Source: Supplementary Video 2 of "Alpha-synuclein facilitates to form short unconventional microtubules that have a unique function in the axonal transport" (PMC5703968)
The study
The authors study how synucleins interact with microtubules and whether they take part in axonal transport, using biochemistry, electron microscopy and live imaging of cultured dorsal root ganglion (DRG) neurons.

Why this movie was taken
It accompanies a movie of the normal synucleins. Neurons express alpha-synuclein tagged with mCherry (shown in grey; brighter means more tagged protein), introduced with lentivirus. The caption lists four mutants: S129A and S129E, changed at a phosphorylation site, and A30P and E46K, found in inherited Parkinson's disease. The printed label names the mutant: the first frame is S129A and the last E46K, so the clips appear to run one after another; the order of the middle two is not confirmed. The arrow marked "Soma" points left, towards the cell body. Filmed at 37 °C, 24–48 h after infection. Playback is 5× real speed; no clock is printed and the frame interval is not stated. Scale bar 5 µm according to the caption.

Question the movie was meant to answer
How is each mutant protein distributed in the neuron, and does it move along the axon?

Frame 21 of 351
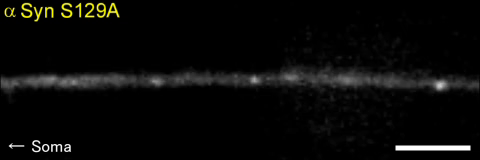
This is a stretch of a sensory (DRG) neuron's axon, a thin process that makes almost none of its own supply of synuclein and depends on delivery from the soma. In axons generally, microtubules lie with their plus ends away from the cell body, so kinesins carry cargo outward and dynein carries it back. Alpha-synuclein is a small, largely unfolded protein that exchanges between cytosol and vesicle membranes. Earlier work places most of it in slow axonal transport, with a smaller fraction moving fast, and this study asks whether microtubules take part. S129A replaces the serine with alanine, so this site cannot be phosphorylated; the clip tests whether the protein still enters the axon and moves.

The mutant has clearly reached the axon: mCherry signal fills the shaft as an uneven, continuous pool, with at least three compact puncta standing out, the brightest on the distal side. The diffuse part is probably soluble or loosely bound protein, while the puncta could be vesicle-associated protein, transported complexes or small aggregates, which mCherry alone cannot distinguish. Loss of phosphorylation at S129 therefore does not prevent axonal entry. A single frame cannot show which puncta are moving, or whether they head toward or away from the soma.

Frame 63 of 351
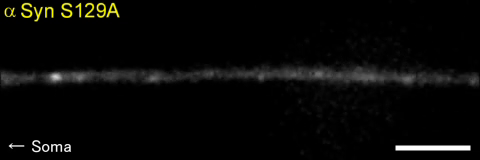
S129A alpha-synuclein is travelling both ways along this axon at once. The brightest punctum, on the distal side in the previous note, heads back toward the soma, covering about 26 µm in 42 frames (roughly 0.6 µm per frame); it slows to about half that pace around frames 44–52, then speeds up again. It stays compact and crosses the diffuse pool without spreading, so diffusion is an unlikely explanation. A long, one-way run fits fast transport, probably driven by dynein toward microtubule minus ends; the vesicle or complex is unseen, and the unstated frame interval prevents a firm speed.

Fainter puncta run outward, as kinesin cargo would. One covers about 7 µm over frames 28–36, another about 6 µm over frames 35–44, and two more follow over frames 40–52. One of these stops near the distal end and is held there for the rest of the interval, so S129A sits in moving and stalled packets side by side. A punctum that was still at first also sets off toward the soma around frame 26 and meets outgoing cargo near frame 30, so the briefly elongated patches are probably crossings. Blocking S129 phosphorylation therefore abolishes movement in neither direction.

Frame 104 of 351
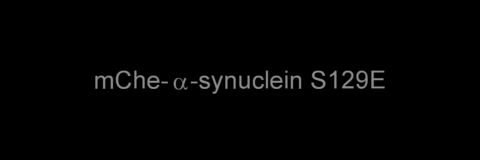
The S129A axon keeps its diffuse pool to the end of its clip, though dimmer, probably from bleaching, and its brightest cargo has gone home. That punctum reaches the very soma-side end of the stretch at frame 68 and is absent from the next frame, so it most likely ran on toward the soma. A second, fainter packet then comes in from the distal end around frame 67 and travels about 4 µm toward the soma by frame 74, until it meets the punctum that had been held there; the two can no longer be told apart with certainty. The elongated patch nearer the soma at frame 77 stays in one place, so it is probably uneven filling of the shaft rather than cargo.

The next mutant is S129E, which settles the second place in the order. Glutamate adds a negative charge that partly imitates phosphoserine. Earlier work in cultured neurons reported slower transport for serine-phosphomimetic synuclein, so this clip asks whether that charge hinders axonal entry or movement. No S129E axon is visible yet.

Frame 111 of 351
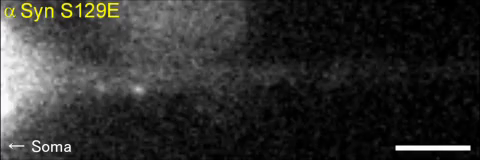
S129E alpha-synuclein has left the cell body and entered the axon, so the negative charge that partly imitates phosphoserine does not block entry. This stretch appears to begin right beside the soma: the intense mass at the soma-side edge is probably the cell body or axon base, where newly made mCherry-tagged protein is concentrated. From there a faint diffuse band follows the axon distally and becomes hard to separate from background. Much of that steep fall may be out-of-focus light from the thick soma, so it is not evidence of poor delivery, and this region should not be compared in brightness with the S129A axon.

One compact punctum stands out about 9 µm from the soma-side edge, with a fainter one just behind it. S129E can therefore gather into packets, perhaps vesicle-bound protein or complexes. This first view cannot show whether they move. The broad haze beside the axon is probably another cell or process out of focus.

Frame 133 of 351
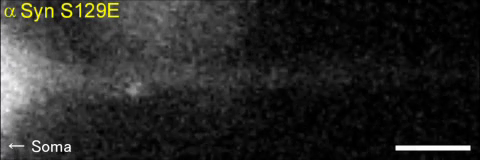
The main S129E packet is staying put near the axon base. Its punctum keeps within about 0.7 µm, shifting about 0.5 µm outward around frames 119–125 and then back; it ends about 0.3 µm nearer the soma, but most of that is a slow shift of the whole scene. The bright S129A punctum averaged roughly 13 µm over a similar number of frames, though the two clips may not share a frame interval. Such small, reversing shifts suggest a tethered or paused structure, perhaps a vesicle held at the axon's margin, where it lies, or a small aggregate. Brief motor pulls or confined jiggling could both explain them.

The fainter punctum behind it is lost soon after the first view and cannot be given a direction. One stalled packet does not show that the negative charge blocks transport, since wild-type cargoes also pause. The diffuse band persists along the shaft, while the soma-side signal dims modestly, more likely from photobleaching or a focus shift than export, as no matching gain appears distally.

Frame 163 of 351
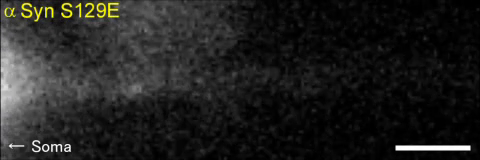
The S129E packet is still held near the axon base, so its confinement now spans about 50 frames, but its leash is longer than it first seemed. It sits almost still to frame 148, moves about 0.9 µm outward by frames 155–157, and is back near its starting place at frame 163. The neighbouring haze barely shifts meanwhile, so this second out-and-back excursion belongs to the packet or its axon. It fits a loose tether, crowded surroundings, or brief pulls by opposing motors.

The packet keeps its contrast to about frame 150, then dims and blurs abruptly as it moves outward, almost vanishing at frames 154–155, and stays weaker afterwards. Movement during the exposure or a change of focus explains that better than bleaching, whereas the soma-side signal and the shaft's diffuse band fade steadily, as bleaching would make them. No other S129E punctum can be followed along the shaft, but with so little signal above background, dim moving cargo could be missed. This clip so far shows axonal entry without clear long-range transport, which is not proof that the negative charge blocks it.

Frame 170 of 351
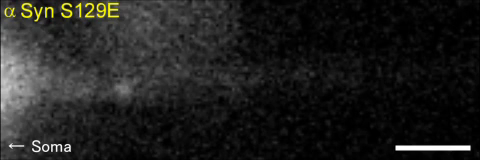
The S129E packet is creeping toward the soma, moving about 0.8 µm in these seven frames. This continues the return from its last outward excursion: since about frame 157 it has covered roughly 1.6 µm in one direction, with only slight hesitations, and it now lies beyond the narrow zone it had kept to. The edge of the neighbouring haze stays in place, so drift of the whole field is unlikely, though the axon itself could have shifted slightly.

Dynein pulling a loosely tethered vesicle could explain this, but so could another confined excursion that later reverses. The pace, about 0.1 µm per frame, is roughly one-sixth that of the S129A runner, so this is not yet a fast run, and the two clips may differ in frame interval. If it continues, the packet was paused rather than permanently anchored.

The packet is easier to see than at its faintest but remains dimmer and slightly broader than at the start of the clip, perhaps because it lies a little out of focus. The soma-side pool and diffuse band are otherwise unchanged.

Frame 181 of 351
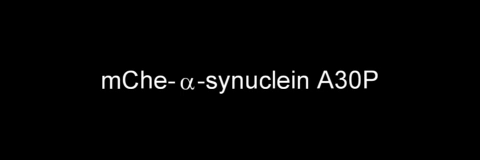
The S129E packet's slow creep toward the soma remains unresolved: the clip has given way to the A30P title, with no later view showing whether the packet broke free or fell back. S129E therefore showed axonal entry and a mostly confined packet, without a clear long run. With one axon and one trackable packet, that is too little to say the negative charge hinders transport.

A30P is the third mutant, leaving E46K last. It puts a proline in the N-terminal region that folds into a helix on membranes; proline disrupts that helix, and earlier work found weaker binding to vesicles. Reports on its axonal transport disagree, some finding slowing and others none. If the packets seen so far are mainly synuclein on vesicles, A30P should probably look more diffuse, with fewer or dimmer puncta. Distinct moving A30P puncta would instead suggest residual vesicle binding or transport in protein complexes. No A30P axon is visible yet.

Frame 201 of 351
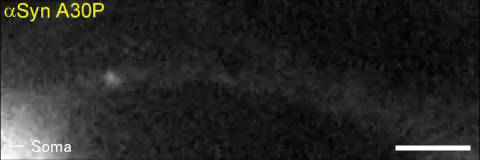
A30P alpha-synuclein has entered the axon and can still gather into a compact packet, despite the proline that weakens its membrane-binding helix. One distinct punctum lies about 7.5 µm from the soma-side edge, and a faint diffuse band follows the axon's gentle arc distally. A dim, short streak about 7 µm farther out may be a second packet, but it barely rises above that band.

The punctum could be synuclein still bound to a vesicle, a protein complex carried without direct membrane binding, or a small aggregate. The expectation that A30P would look mostly diffuse is therefore neither confirmed nor ruled out: puncta are few, but the whole shaft is dim and expression may differ between neurons. The faint band bends from the packet down toward the intense mass at the soma-side edge, so that mass is probably this neuron's own cell body, partly out of focus. With only one view of this axon, neither movement nor direction can be judged yet.

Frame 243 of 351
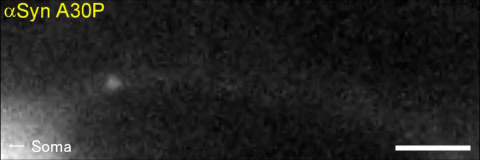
The A30P packet is being held in place near the soma-side end of the axon, wandering without making a run. It slips about 0.2 µm toward the soma by frame 210, jumps about 0.5 µm outward by frame 214, drops back about 0.6 µm by frame 229, then edges outward again, ending almost where it began along the axon. It also settles about 0.4 µm to one side by frame 243; part of that is a slow shift of the whole scene, and the rest may be movement within the axon.

These reversing steps resemble the S129E packet's and fit a tethered vesicle, brief opposing motor pulls or a trapped aggregate. Because the packet stays compact for over 40 frames, it is a lasting structure, although individual A30P molecules could still be exchanging on and off it.

The dim streak farther out stays in one place and is lost after about frame 217, so it is weak evidence for a second packet. The soma-side signal fades slightly, probably from bleaching, while the packet holds its brightness. A30P has not yet shown long-range transport here.

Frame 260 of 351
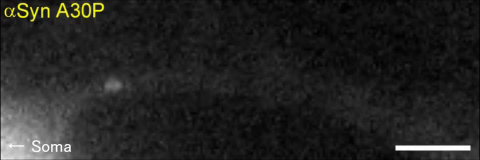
The A30P packet remains held near the soma-side end of the axon, now for almost 60 frames, and its confinement has tightened. Over this interval it stays within about 0.2 µm, without even the small back-and-forth excursions seen earlier; at the S129A runner's pace it would have covered roughly 10 µm, if the clips share a frame interval. This favours a docked or trapped structure over one being repeatedly pulled by opposing motors, though engaged motors in balance could also hold it still. Its slight flattening at frames 249 and 260 comes and goes, so it is not evidence of splitting or stretching.

No other A30P punctum can be followed along the shaft, where the faint diffuse band persists from the packet outward. The packet has not lost brightness, so any A30P molecules leaving it are being replaced, or they are not leaving.

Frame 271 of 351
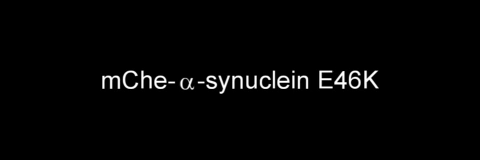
The A30P packet was still held near the soma-side end when last seen, and its clip has now given way to the E46K title. A30P therefore showed axonal entry and one lasting, confined packet, but no clear long run. As with S129E, one trackable packet in one axon is too little to blame the mutation for the stall.

E46K swaps a negatively charged glutamate for a positively charged lysine in the N-terminal membrane-binding region. Earlier biochemical work found that it binds negatively charged membranes more strongly than wild type and forms filaments more readily, although later studies did not detect the difference in binding [PMC6597829]. It is still a useful contrast to A30P. If puncta mainly report synuclein on vesicles, and E46K does bind more strongly, it should probably show more or brighter ones against its diffuse pool. Long directed runs would favour carried cargo; persistently still puncta could be paused vesicles or aggregates. No E46K axon is visible yet.

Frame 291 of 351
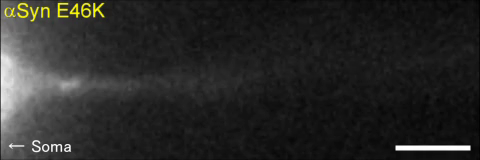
E46K alpha-synuclein has entered the axon and, like the other mutants, combines a diffuse pool with a concentrated packet. The soma-side signal narrows into the shaft like a cell body tapering through its axon hillock, so this stretch probably begins at the axon's origin, where newly made protein enters. The diffuse band weakens steeply over the first 15–17 µm and goes on distally only as a very faint line; light from the thick soma exaggerates that fall, so it does not measure delivery.

The packet lies about 4.5 µm from the soma-side edge and is elongated along the axon, roughly 1.4 µm long with a slightly uneven interior. It could be two neighbouring vesicles, one tubular carrier, a small aggregate, or cargo blurred by movement during the exposure. With only one packet evident, the expectation that stronger membrane binding would give more puncta gains no support yet, although dim ones could be hidden. One view cannot show whether it moves.

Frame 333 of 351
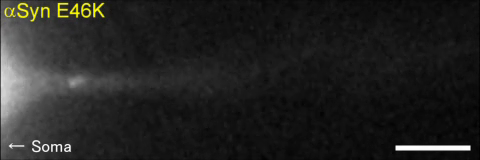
E46K alpha-synuclein sends out a faint packet on a short outward trip while its main packet shuffles near the axon's origin. The faint spot appears at the distal end of the main packet around frame 316 and moves about 2.4 µm outward by frame 321, roughly 0.45 µm per frame and so not far below the S129A runner's pace if the clips share a frame interval. It then pauses, slips slightly back and is lost after frame 324. A directed burst like this fits kinesin-driven cargo; whether it split from the main packet or only passed it cannot be told. E46K can therefore move along the axon, at least briefly.

The main packet slips about 0.4 µm toward the soma by frame 293, advances about 0.8 µm outward by frame 312, falls back, then moves outward again, ending about 0.5 µm farther from the soma. Alternating pulls by kinesin and dynein, or a loose tether, could produce this. It keeps its elongated outline and looks two-lobed at frame 305; at this slow pace, movement during the exposure cannot explain its length, so two adjoining vesicles, one long carrier or a small aggregate are likelier. The diffuse pool remains in the shaft.

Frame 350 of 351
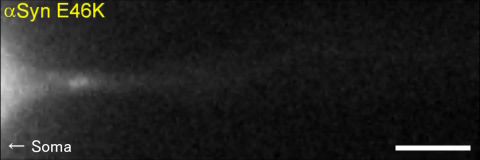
E46K alpha-synuclein's main packet takes one more small step outward, about 0.3 µm by frame 335, and then settles near the axon's origin without breaking into a run. From there to the end it wavers by no more than about 0.4 µm with little net change, which fits a docked vesicle, motors in balance or a trapped aggregate. It remains about 1.4 µm long and often looks two-lobed, with the lobes neither separating nor merging, so if these are two vesicles they are held together or by the same obstacle. No other E46K cargo can be followed along the faint shaft in this last stretch.

As the movie closes, all four mutants have entered the axon and formed both a diffuse pool and compact packets. S129A showed long runs toward the soma and outward; E46K showed one short outward burst; S129E and A30P showed none that can be followed. The three main packets of these other mutants lay close to the soma-side end in dim shafts, one axon each, so these clips cannot rank the mutants' transport; that needs many axons and the normal protein for comparison.

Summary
A DRG neuron makes alpha-synuclein mainly in its soma, and its axon depends on delivery along microtubules. In other work, most synuclein travels slowly and a smaller fraction moves fast, probably with vesicles or complexes. Here each mutant formed a diffuse axonal pool, probably soluble or loosely bound protein, plus compact packets of unknown composition.

S129A filled its shaft at frame 21 and carried cargo both ways. Its brightest packet ran about 26 µm toward the soma by frame 63 and left the stretch after frame 68, as dynein-driven cargo would, while fainter packets ran 2–7 µm outward over frames 28–52; one then stalled. Another came in toward the soma over frames 67–74. The S129E packet, near the axon base, made out-and-back shifts of about 0.5 and 0.9 µm during frames 111–163 and was still creeping somaward at frame 170. The A30P packet wandered slightly from frame 201 to 243 and was nearly still to frame 260. The E46K main packet, elongated near the axon's origin, shuffled during frames 291–333 and had settled by frame 350, but a faint spot moved about 2.4 µm outward from it over frames 316–321. The frame interval is unstated, so speeds remain unknown.

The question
The movie answers this partly. On distribution it is fairly clear: all four mutants enter the axon and combine a diffuse pool with at least one packet (frames 21, 111, 201, 291). The three dim axons lie beside bright soma-side signal, so their brightness cannot be compared with S129A.

On movement, S129A is clear, with runs in both directions (frames 21–74), much like the companion clip of normal alpha-synuclein, where some puncta run both ways and others stay put. E46K showed one short outward burst (frames 316–321). S129E and A30P showed only small or reversing shifts (frames 111–170, 201–260). The authors' caption reports less movement for these three mutants, and the clips agree in direction. They do not show immobility by themselves: dim or fast cargo could be missed, slow movement of the diffuse pool would be invisible, and each mutant has one axon.

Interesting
First, the three confined packets all lay within about 10 µm of the soma-side edge, whereas S129A's runs were in a stretch with no soma visible. Cargo may be held or sorted near the axon's origin, independently of mutation. In the companion wild-type clip, puncta were also held for long periods toward the soma side while others ran, so holding does not require a mutation. Confidence is low, because location and mutant are confounded. Filming wild type and every mutant at both proximal and distal sites, with an initial-segment marker such as ankyrin-G, would test this.

Second, the E46K packet stayed about 1.4 µm long and often looked two-lobed (frames 291–350), and a small spot moved off from its distal end. It could be adjoining vesicles, a long carrier or a small aggregate that sheds or passes cargo. The shape and the spot's outward movement are moderately certain; identity and origin are not. Vesicle co-labelling, FRAP and correlative electron microscopy could separate these.

Third, A30P kept a compact packet of steady brightness for almost 60 frames despite its weakened membrane binding. Residual binding, a protein complex or aggregation could explain it. Persistence is fairly certain, mechanism is not. FRAP would measure exchange, and two-colour imaging with a synaptic-vesicle marker would test vesicle association.

